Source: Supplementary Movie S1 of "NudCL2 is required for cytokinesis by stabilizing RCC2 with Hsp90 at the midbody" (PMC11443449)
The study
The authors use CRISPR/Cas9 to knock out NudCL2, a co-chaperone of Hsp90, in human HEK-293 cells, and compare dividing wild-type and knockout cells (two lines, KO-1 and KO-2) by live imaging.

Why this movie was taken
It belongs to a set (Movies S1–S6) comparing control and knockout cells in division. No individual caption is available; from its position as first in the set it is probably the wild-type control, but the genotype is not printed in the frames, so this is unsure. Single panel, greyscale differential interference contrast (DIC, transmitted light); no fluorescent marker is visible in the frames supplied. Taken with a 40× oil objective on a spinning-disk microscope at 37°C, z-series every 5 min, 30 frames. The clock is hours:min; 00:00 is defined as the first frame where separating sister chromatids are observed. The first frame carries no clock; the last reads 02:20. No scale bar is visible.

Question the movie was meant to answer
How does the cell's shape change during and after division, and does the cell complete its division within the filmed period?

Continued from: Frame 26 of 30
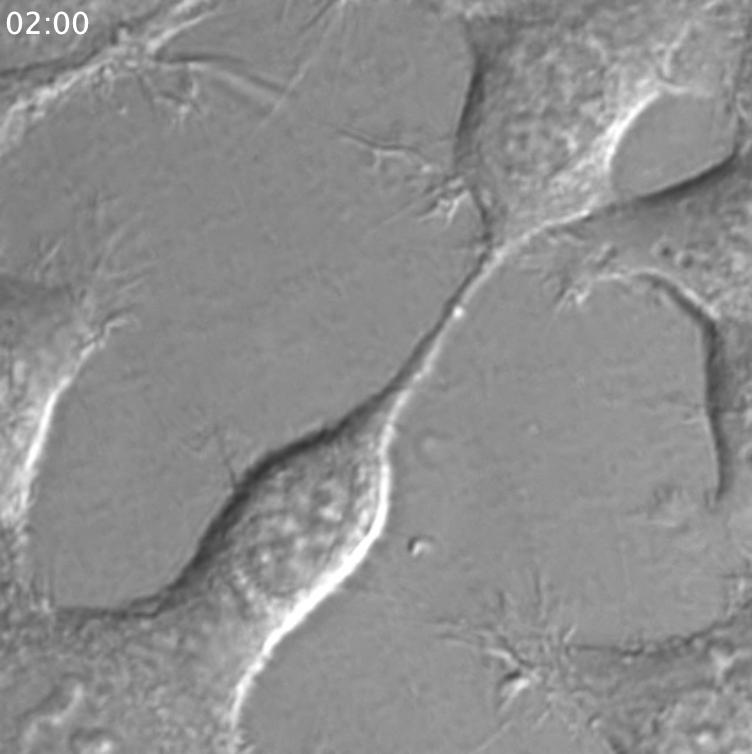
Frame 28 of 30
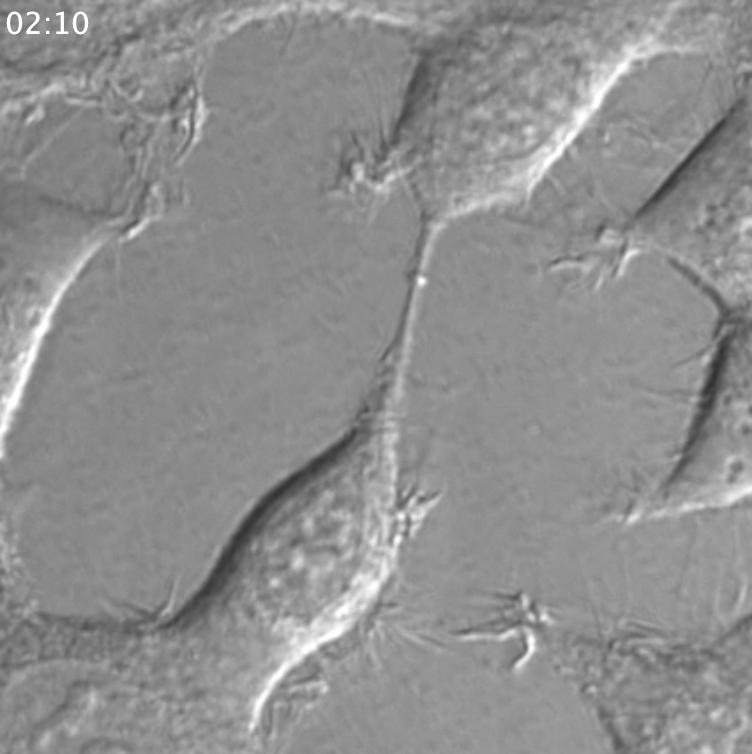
The daughters have evened their bridge into a slender, nearly straight strand, still continuous at 02:10. Its narrowest part has barely thinned since 02:00; what changed is the broad arm of the daughter beside the flat cells, which emptied toward its body and left a short fibre-edged taper at its base. Traction is probably draining cytoplasm from the bridge again, and a thinner bridge usually precedes ESCRT-III cutting, though no break is visible. The refractile spot stays nearer the sister and now spans much of the strand's width, which strengthens the midbody reading without proving it.

The sister's supposed junction with the thick cell parted by 02:05, leaving only fine fibres across the gap, so my "early junction" was at most a transient adhesion. Once freed, the sister moved its body and bridge end away from that cell, toward its spiky tuft. The other daughter sprouted a new tuft on its recently smoothed side by 02:05; this shrank by 02:10 while fine fibres fanned toward a neighbour's spiky process. Both daughters are thus still probing for stable anchorage.

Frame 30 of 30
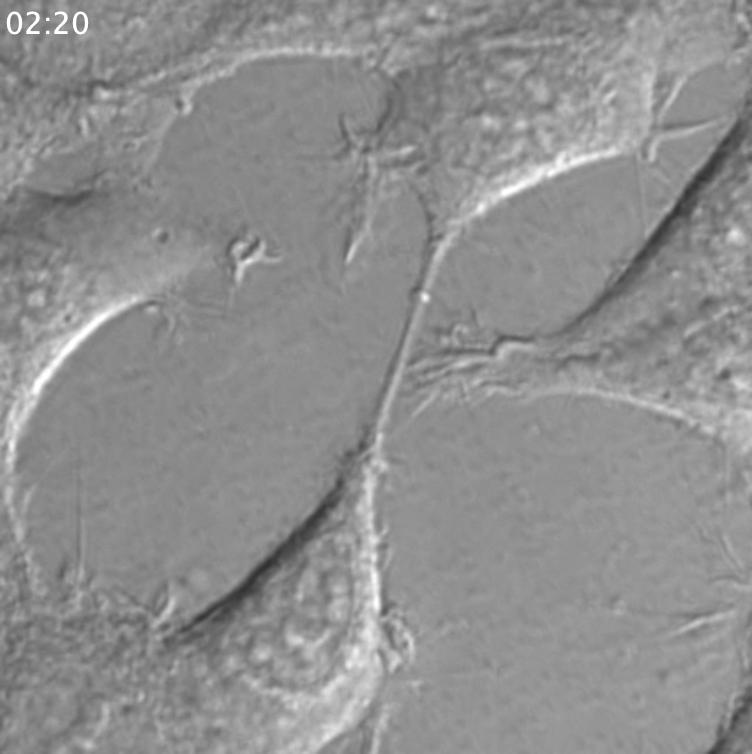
The daughters end the movie well spread but still joined by a slender bridge 140 minutes after chromatid separation, so abscission is not visible. The bridge looks longer and more even, as the arm of the daughter beside the flat cells drained further into its body. The refractile spot stayed within the bridge, nearer the sister but slightly farther from it than at 02:10; it could be a midbody, although DIC cannot show whether cytoplasm is already sealed there. Each daughter holds one rounded, granular nucleus, so interphase nuclei have re-formed while the cytoplasmic link persists.

The sister spread against the thick cell at 02:15, then parted from it by 02:20, leaving fine fibres and a concave, probably contractile edge. Its tuft vanished, then a new fan appeared. The thick cell now sends a frayed process up to the bridge, firmly against my mitotic-entry guess.

Furrowing therefore finished quickly, and respreading followed without regression. In other cultured cells abscission can take hours, so this is no evidence of failure. If this is wild type, it sets the baseline for the knockouts.

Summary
The cell couples chromosome separation to cytokinesis, then uses adhesion and actomyosin to respread its daughters. Before the clock starts it was rounded, probably in metaphase, and held by two opposite tethers. Chromatids separated at 00:00. The cell elongated and indented by 00:05, and by 00:10–00:15 its furrow had narrowed to a short neck, presumably through a RhoA-driven contractile ring. Blebs at 00:05–00:15, first polar and then also beside the furrow, probably released cortical pressure; distinct blebs were gone by 00:20. From 00:25 both daughters stretched along the old tether axis, and by 00:45 they were flattening and crawling apart. From 00:45 the neck became a longer bridge as cytoplasm drained into the cell bodies, probably under traction; lengthening paused at 01:05–01:15 and resumed until 01:25. Protrusions and contacts with neighbours formed and failed within minutes. The bridge shortened by about a third between 01:25 and 01:40 as one arm refilled, lengthened again by 01:50, and was a slender strand by 02:10. Its narrowest part thinned by just over half between 00:55 and 02:15, even while the bridge was shortening. At 02:20 both daughters were well spread, each with one re-formed nucleus, and still joined.

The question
The movie answers this partly. Shape change is clear: one round cell (frame 1) elongated, blebbed and furrowed by frame 5, formed two tapered daughters by frame 7, and ended as two flattened, polarised cells (frames 11–30). Furrowing finished quickly and did not regress. Completion of division is not shown: a continuous bridge remains at 02:20 (frame 30), with no visible break. DIC cannot show whether its cytoplasm was already sealed. Abscission can take hours in other cultured cells, so the film may simply end too early. The genotype is unmarked, but companion movies S2 and S3 make the control reading likelier: their cells furrow just as fast, yet the daughters never draw out a long bridge and finish close together, apparently as one body with two nuclei. The supplement names cytokinesis failure as the effect of NudCL2 loss. The contrast therefore lies after furrowing, in keeping the daughters apart, but single cells cannot establish it.

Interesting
First, the bridge's length and its narrowest width came apart. Its arm drained, refilled by 01:40 and drained again by 02:10, like a reversible reservoir set by daughter traction, but the narrowest part kept thinning through the refilling. Stretch alone does not explain that; local constriction or one-way drainage might. I am fairly sure of the shape changes but not of the cause. Cytoplasmic GFP with traction-force imaging, or myosin II inhibition after furrowing, would test it.

Second, a refractile spot, clear from 01:40 and faintly traceable to about 01:30, stayed in the bridge and kept closer to one daughter (frames 24 and 30). It is probably a midbody, in which case its position might bias where the first cut falls or which daughter inherits the remnant. Confidence is moderate; CEP55 or MKLP1 with tubulin and CHMP4B, imaged for longer, would decide.

Third, respreading began along the old tethers, by 00:25, which suggests that mitotic adhesions preserve spatial memory, as retraction fibres do in other cultured cells (PMC7614879). Confidence is moderate, since a neighbour could also have pulled a daughter. Micropatterned single cells with labelled integrin, and laser-cut tethers, would separate these explanations.

